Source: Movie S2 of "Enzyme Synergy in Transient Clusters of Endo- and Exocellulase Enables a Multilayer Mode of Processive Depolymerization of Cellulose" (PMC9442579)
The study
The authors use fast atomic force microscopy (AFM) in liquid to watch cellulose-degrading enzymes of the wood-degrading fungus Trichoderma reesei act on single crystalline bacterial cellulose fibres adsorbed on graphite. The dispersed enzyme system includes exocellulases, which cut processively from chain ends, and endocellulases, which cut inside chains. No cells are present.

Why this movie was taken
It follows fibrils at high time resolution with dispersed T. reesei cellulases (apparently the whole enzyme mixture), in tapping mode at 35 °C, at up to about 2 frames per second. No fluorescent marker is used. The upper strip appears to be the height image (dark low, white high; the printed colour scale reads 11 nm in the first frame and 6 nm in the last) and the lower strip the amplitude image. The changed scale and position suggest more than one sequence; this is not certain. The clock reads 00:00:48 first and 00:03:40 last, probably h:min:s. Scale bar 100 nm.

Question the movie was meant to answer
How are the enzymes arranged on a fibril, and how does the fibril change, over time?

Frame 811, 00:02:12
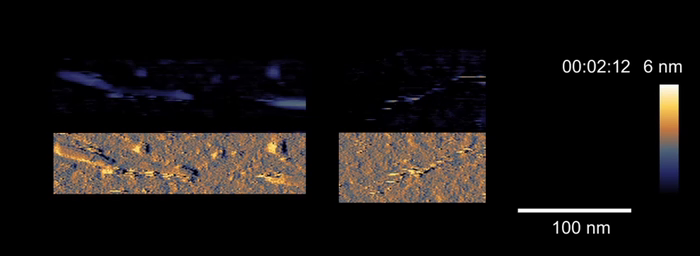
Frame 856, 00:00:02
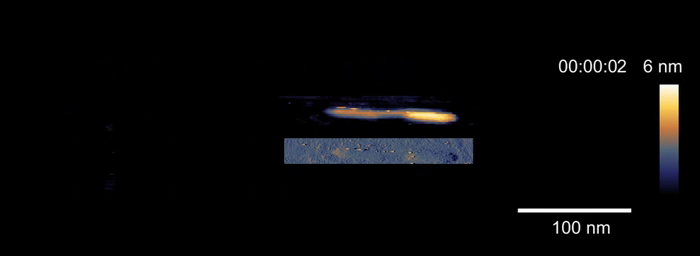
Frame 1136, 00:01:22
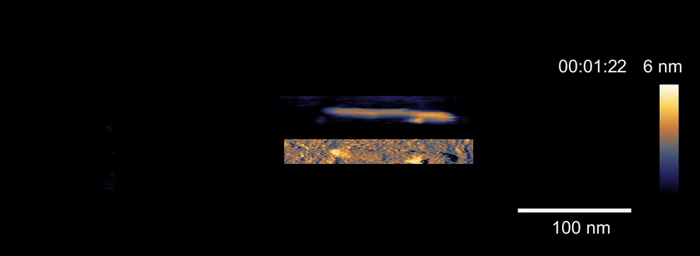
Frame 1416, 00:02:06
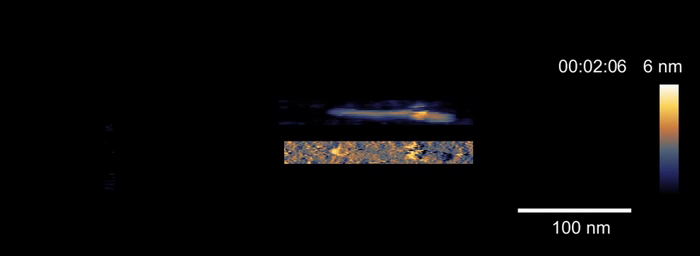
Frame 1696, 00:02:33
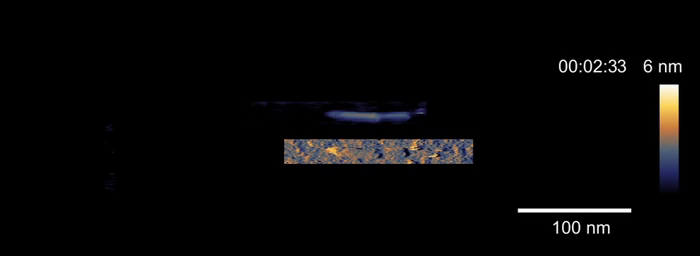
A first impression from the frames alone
Both later break points match height boundaries already present in the first image. Seen: at clock 0:02 the fibril already has three stretches: a thin part about 45 nm long, a lower waist a little under 30 nm long, and a taller end of about 40-45 nm. The two edges of the waist lie, within a few nanometres, where the step notch (2:08) and the inner notch (2:11) appear. The fibril is then lost in these three units: tall end at 2:16, former waist at 2:51-2:55, thin part by 3:40. The exposed faces are blunt across the whole width. Inference: the clusters may reveal and deepen built-in junctions rather than make notches at arbitrary places. Such junctions could be staggered chain ends, a disordered zone or overlapping sub-fibrils. This changes the earlier reading that clusters create the boundaries. Established: cellulose is thought to contain occasional less ordered sites that hydrolyse preferentially. Caveat: this is one fibril, and earlier digestion before 0:02 could have made the waist.

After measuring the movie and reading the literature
Cellulose fibril breaks at seams visible beforehand
One short cellulose fibril under attack by fungal enzymes broke at the two places where it already changed height in the first image, and its three segments then disappeared one after another, as the authors' own movie legend says; two other fibrils matched only in part.

The third fibril in this movie is digested as if it were made of three blocks. I rebuilt heights from the colour bar and plotted them along the fibril against time. At first there is a thin part about 44 nm long, a waist of 28 nm and a taller end of 43 nm, with edges at 375 and 407 px. The outer notch opens at 413 px and the waist left behind ends at 407 px. The inner notch opens at 380-381 px and the last thin piece ends at 377 px. So 2 of 2 breaks are within 6 nm of an early edge, inside the first reader's 10 nm limit. The lengths of thin part and waist do not change across a re-crop near frame 1600, so alignment does not make the match.

The needed tests that could not be run come first: no enzyme-free image of this fibril, no stiffness or phase image, and no survey of many fibrils. The edges could therefore be relics of earlier peeling, and the waist did thin faster at first. Two measurements favour something deeper here. The inner step had gone, and even slightly reversed (0.35 to -0.17 nm), before the notch opened at its site (depth -0.08, then 0.49 nm). The upper outer step retreated to about 425 px, but the through-cut came near its old position. The fibril axis is also bent from the start, one bend near the inner break, the other clearly off the outer break in the early fit.

Repeats are weak. In fibril 1, 2 of 4 sites match: an early waist deepens and an early bend lies near the end of the remnant, but the front also stops at two places without an early bend. In fibril 2, 1 of 3 late dips matches, among enzyme blobs that blur the reading. Together that is 5 of 9 sites in 3 fibrils. No other movie gave a measured repeat. I therefore claim the match for the third fibril only.

'Reveal, not make' goes too far: a cluster sits at the inner site before the notch and then sweeps along the waist. That the site is disordered cellulose is inference.

The source paper already has the main point: its supplement calls this fibril seemingly composed of three segments lost in turn, and its Results place clusters at internal defects. The same group earlier mapped less ordered nanodomains, some without height contrast. What remains is the measured distances and the notch at an erased step, so I score it low.

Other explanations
1. Earlier enzyme action made the steps and exposed chain ends, and later attack resumed there. About 0.25. For: the first image is not shown to precede enzyme; the waist thinned faster at first (thin minus waist rose from 0.35 to 0.59 nm), so enzyme was shaping this step. Against: the inner step was gone before its notch opened; the outer upper step moved about 16 nm while the deep cut stayed.

2. Coincidence or selection of a good example. About 0.1. The 3-4% figure is uncorrected, and the other two fibrils match at only 3 of 7 sites.

3. Imaging artefact (re-cropping, drift, tip broadening). Under 0.05. Segment lengths are conserved across the crop jump; tip broadening may explain 3-6 nm offsets.

4. Tip-driven breakage at weak points. Not excluded for the final loss of the tall end near frame 1597; it would still need a weak point.

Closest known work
Nearest: PMC9442579 (source, opened): same fibril, three segments named, clusters at defects. Left as new: only the measured edge-to-break distances and the notch opening where the step had been erased.
PMC8576811 (same group, opened by passages): phase and peak-force AFM show alternating less ordered nanodomains in bacterial cellulose, some with no height feature; dispersed cellulases often start internally at defects. Same idea; it reports minimal fragmentation by dispersed cellulases.
PMC9968341 (opened by passages): amorphous or inner-broken regions as breakpoints in rice microfibrils, spacing 61-97 nm; different material.
PMC4491835 (opened by passages): kink angles in wood nanofibrils argue against alternating amorphous domains; warns against equating bends with amorphous zones.
PMC5815216 (opened by passages): AFM of LPMO and Cel7A; no break-site registration in the passages seen.

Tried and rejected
General claim that fibrils break at early bends: dropped, because only 5 of 9 sites matched in 3 fibrils and the third fibril's outer bend is off its break in the early fit. The first colour inversion included grey caption pixels and was redone. The S1 colour-scale inversion failed and its brightness kymograph was spoiled by overlays, so S1 is judged by eye: an early dip and jog perhaps 13 nm, with drift, from where the left piece later ends. S4 height steps stay put through the Cel7A-only phase apart from re-cropping jumps; break sites there were not measured.

